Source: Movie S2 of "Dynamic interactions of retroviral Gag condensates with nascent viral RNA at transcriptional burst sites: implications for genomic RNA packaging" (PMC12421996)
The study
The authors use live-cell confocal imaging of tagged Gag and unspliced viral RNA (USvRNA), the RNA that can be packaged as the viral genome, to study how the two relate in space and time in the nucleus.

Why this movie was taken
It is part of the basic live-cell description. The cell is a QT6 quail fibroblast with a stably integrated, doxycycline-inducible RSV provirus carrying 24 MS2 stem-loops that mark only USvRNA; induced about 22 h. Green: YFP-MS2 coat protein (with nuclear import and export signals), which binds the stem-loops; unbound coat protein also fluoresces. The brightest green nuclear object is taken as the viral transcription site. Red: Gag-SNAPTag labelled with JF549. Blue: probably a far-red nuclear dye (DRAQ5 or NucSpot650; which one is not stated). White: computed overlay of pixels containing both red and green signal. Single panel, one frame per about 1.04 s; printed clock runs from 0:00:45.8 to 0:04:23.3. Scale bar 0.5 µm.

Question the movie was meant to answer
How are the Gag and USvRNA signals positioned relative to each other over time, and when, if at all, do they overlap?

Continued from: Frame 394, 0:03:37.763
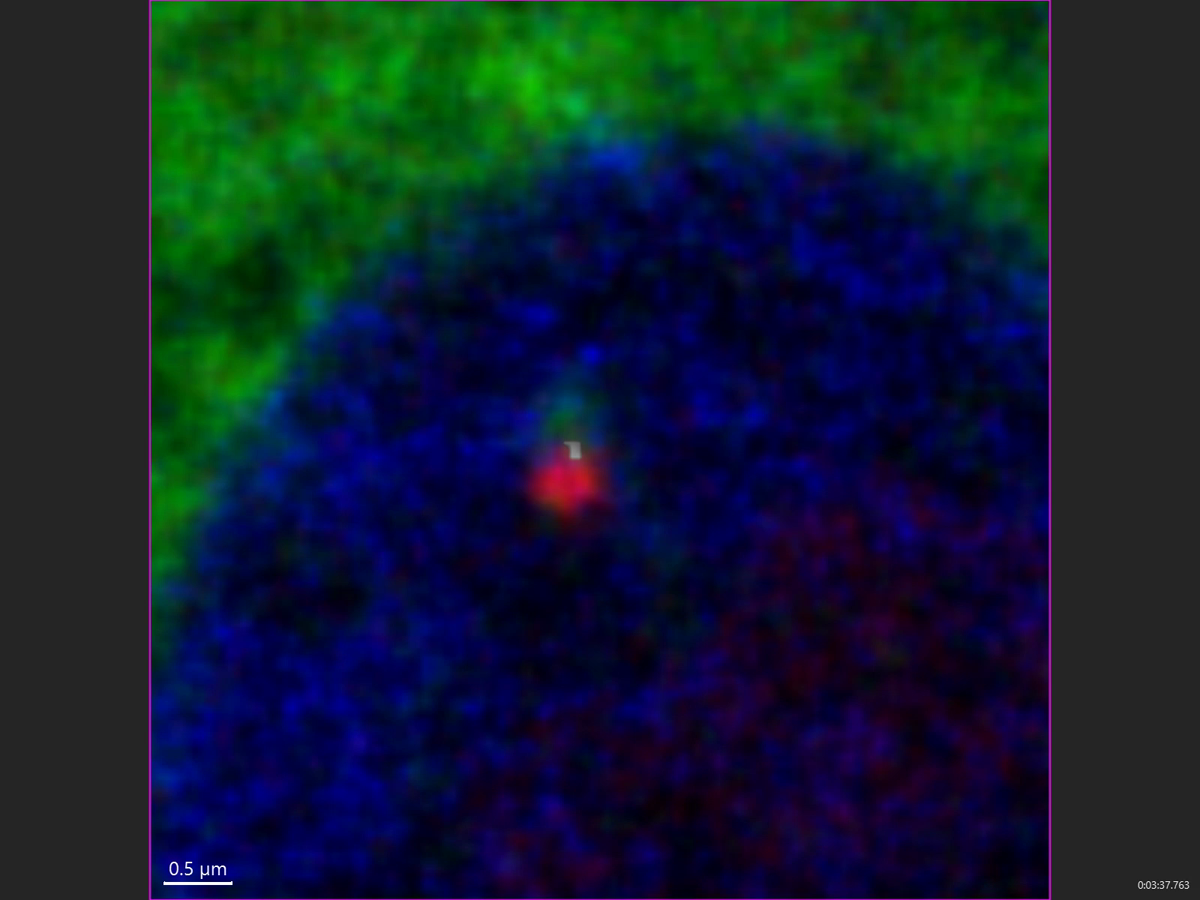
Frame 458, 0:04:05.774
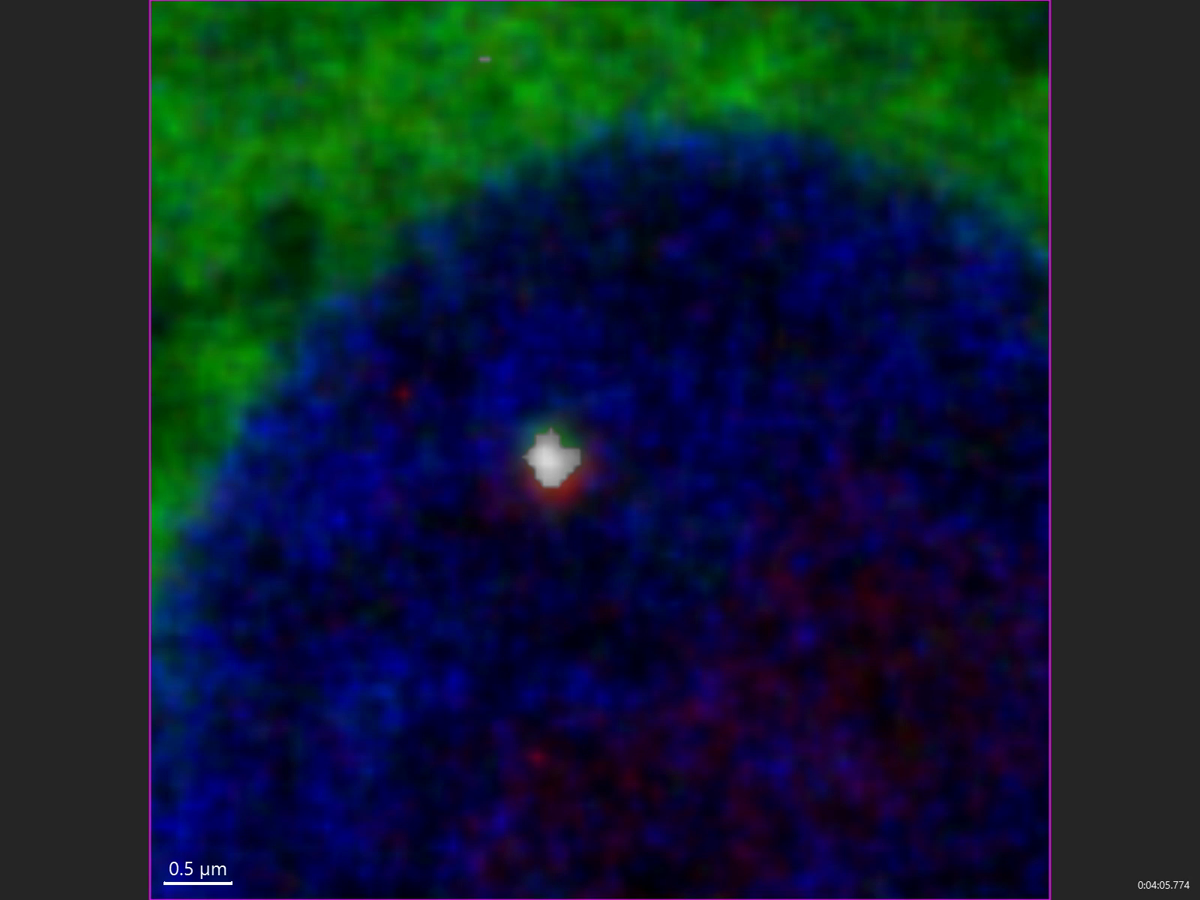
Gag and the USvRNA focus have come back together, so the offset that earlier looked settled was a long excursion within a reversible association. The overlap is minimal at 3:37-3:42, then grows from about 3:47 and covers most of both foci by 4:01 and now, the most complete since about 2:06. Gag's remaining edge lies to one side at 4:01 and mostly toward the nuclear interior at 4:06, so it still shifts within the contact.

Both partners moved, each by roughly 0.2 µm toward the other relative to the nuclear edge, though the overlap mask makes the centres hard to place. That is plausible for constrained chromatin motion over about 25 s. Gag held in a separate chromatin gap now looks less likely; a flexible tether, perhaps NC on nascent USvRNA, or one shared pocket fits better. However, Gag and USvRNA still brighten and fade in opposition as they overlap, so the pair could have rotated so that Gag lies above or below the site. No USvRNA visibly leaves.

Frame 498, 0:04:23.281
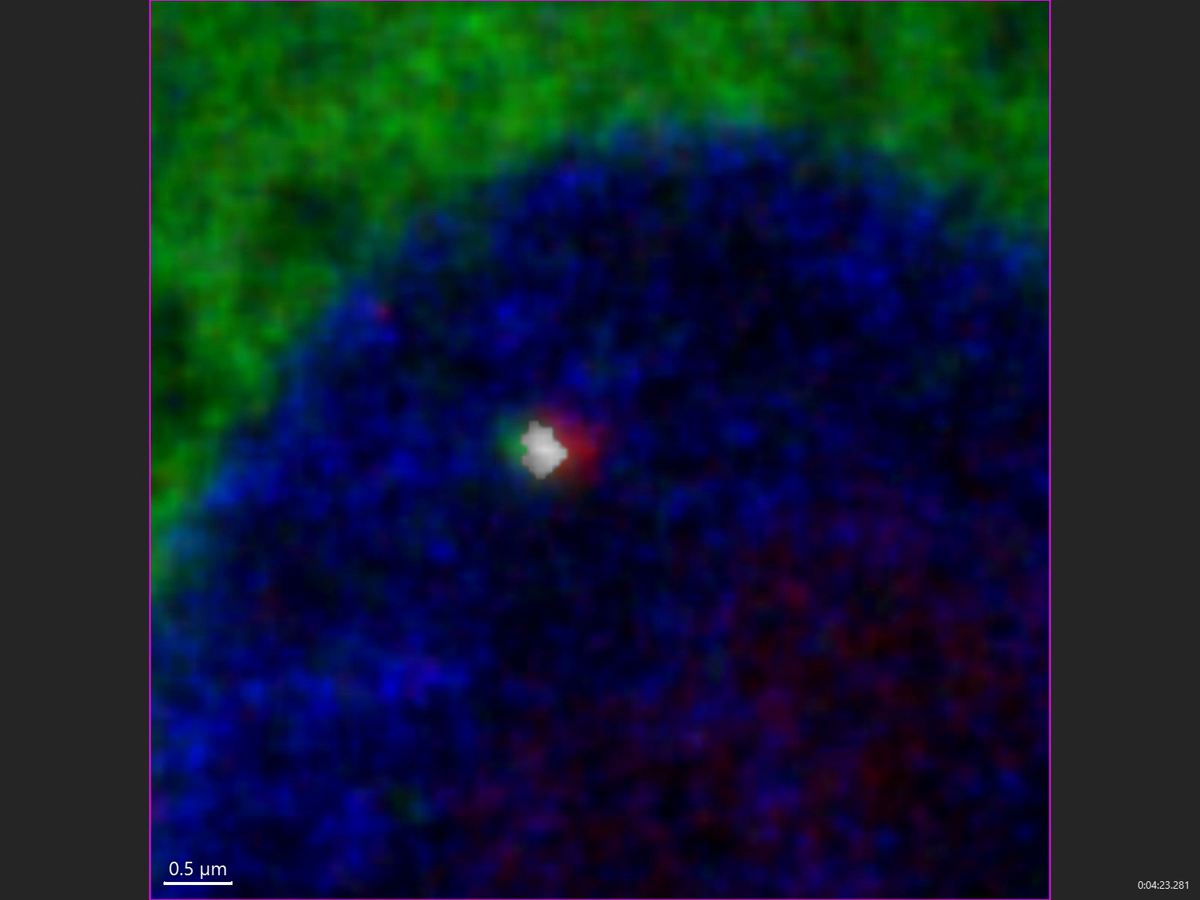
Gag is still held at the transcription site as the movie ends, about three and a half minutes after it moved onto the USvRNA. Overlap stays broad through about 4:15 while Gag slides around the USvRNA from one flank toward another. From 4:17 Gag stands out strongly there, and by 4:20 the overlap has narrowed and USvRNA emerges on the opposite side, toward the nearest nuclear edge, because both foci have shifted. The centres are now roughly 0.25-0.3 µm apart.

Gag and USvRNA therefore change direction and distance without parting, which fits many weak NC-RNA contacts on nascent USvRNA better than one rigid attachment, though a shared chromatin pocket would still look similar. Both partners are visible together now, but their signals were still alternating a few seconds earlier, so a small difference in depth cannot be excluded.

Across the movie, Gag and USvRNA begin apart, meet, and then alternate between broad overlap and side-by-side positions. The USvRNA focus is dimmer than at the start, but cytoplasmic coat protein has faded by a similar fraction, so bleaching probably explains most of this. USvRNA remains at the site and none visibly leaves with Gag, so the frames support prolonged, dynamic association but do not show packaging or export.

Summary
The integrated provirus makes USvRNA, which coat protein marks as one persistent focus just under 2 µm inside the nuclear edge, probably many RNAs at the transcription site. Earlier work showed that Gag, made in the cytoplasm, also enters the nucleus, and found it at large nuclear USvRNA foci in 73% of acutely infected cells [PMC7157774]. Here a nuclear Gag focus starts about 0.65 µm from the USvRNA (0:45.8), touches it by 0:49.3, coincides with it by about 0:50, and stays close until the movie ends at 4:23.3.

Gag alternates between broad overlap (around 1:05-1:21, 1:38-1:43, 1:57-2:06 and 4:01-4:15) and side-by-side positions. Its longest offset, on the side facing the nuclear interior, runs from about 2:28 to 3:47, with some contact; spacing reaches almost 0.6 µm before the two rejoin. Gag does most of the moving until about 1:55. Later both foci wander by similar amounts, and the separation after 2:06 comes mainly from the USvRNA shifting about 0.2 µm. Weak, repeated NC-RNA binding could explain this, as could confinement in a shared chromatin pocket. Coat protein fades by about 40% in the cytoplasm and by a similar fraction at the site, so the site's slow dimming is probably mostly bleaching. No USvRNA visibly leaves with Gag.

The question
The movie answers this clearly for position in the image plane, but only partly for true contact. Gag and USvRNA begin separate (0:45.8), overlap from 0:49.3, then remain neighbours for about three and a half minutes. Overlap is intermittent and varies in extent: partial at 1:24.3, narrow at 2:48.7, absent several times between 3:05 and 3:34, nearly absent at 3:37.8, broad by 4:01 and partial at 4:23.3, with Gag extending to one side. Gag takes up several positions around the USvRNA rather than one fixed side. This meeting is probably not the first: Movie S1, which appears to be the same recording mirrored and from an earlier start, shows overlap before 0:40. Because overlap can occur between objects at different depths, and is thresholded, these frames show prolonged, dynamic proximity in one cell, not binding, packaging or export.

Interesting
1. Gag and USvRNA move around each other yet stay within about 0.6 µm after 0:50. This could mean a flexible RNA tether or a chromatin pocket. I am confident of the restricted range, not its cause. Three-dimensional tracking of both foci, with NC mutants and chromatin-locus controls, would help separate these.

2. The Gag focus brightens by about a third or more over the movie, although the diffuse Gag deeper in the nucleus fades by about a third. Gag may be accumulating through assembly at the site. In Movie S1, after this clip ends, the USvRNA focus fades almost completely between about 4:35 and 5:15, while cytoplasmic coat protein barely changes and Gag brightens further and stays. Transcription could have stopped, or the RNA could have left the focal plane. Confidence is low, because Gag and USvRNA change strength in opposite directions throughout, which suggests drift through focus. Fast z-stacks with integrated intensity, plus photobleaching recovery of Gag, would test growth and exchange.

3. A second, diffuse Gag pool persists deeper in the nucleus, without a matching coat protein focus. It could be a nucleolus, although RSV Gag has been detected in nucleoli when its nuclear export was blocked [PMC3856414], or Gag in nucleoplasm. The nuclear dye is not clearly reduced there, so it does not settle the point. The pool is evident; its identity is uncertain. A fibrillarin marker would identify it, and photoactivating Gag there would show whether it supplies the transcription site.

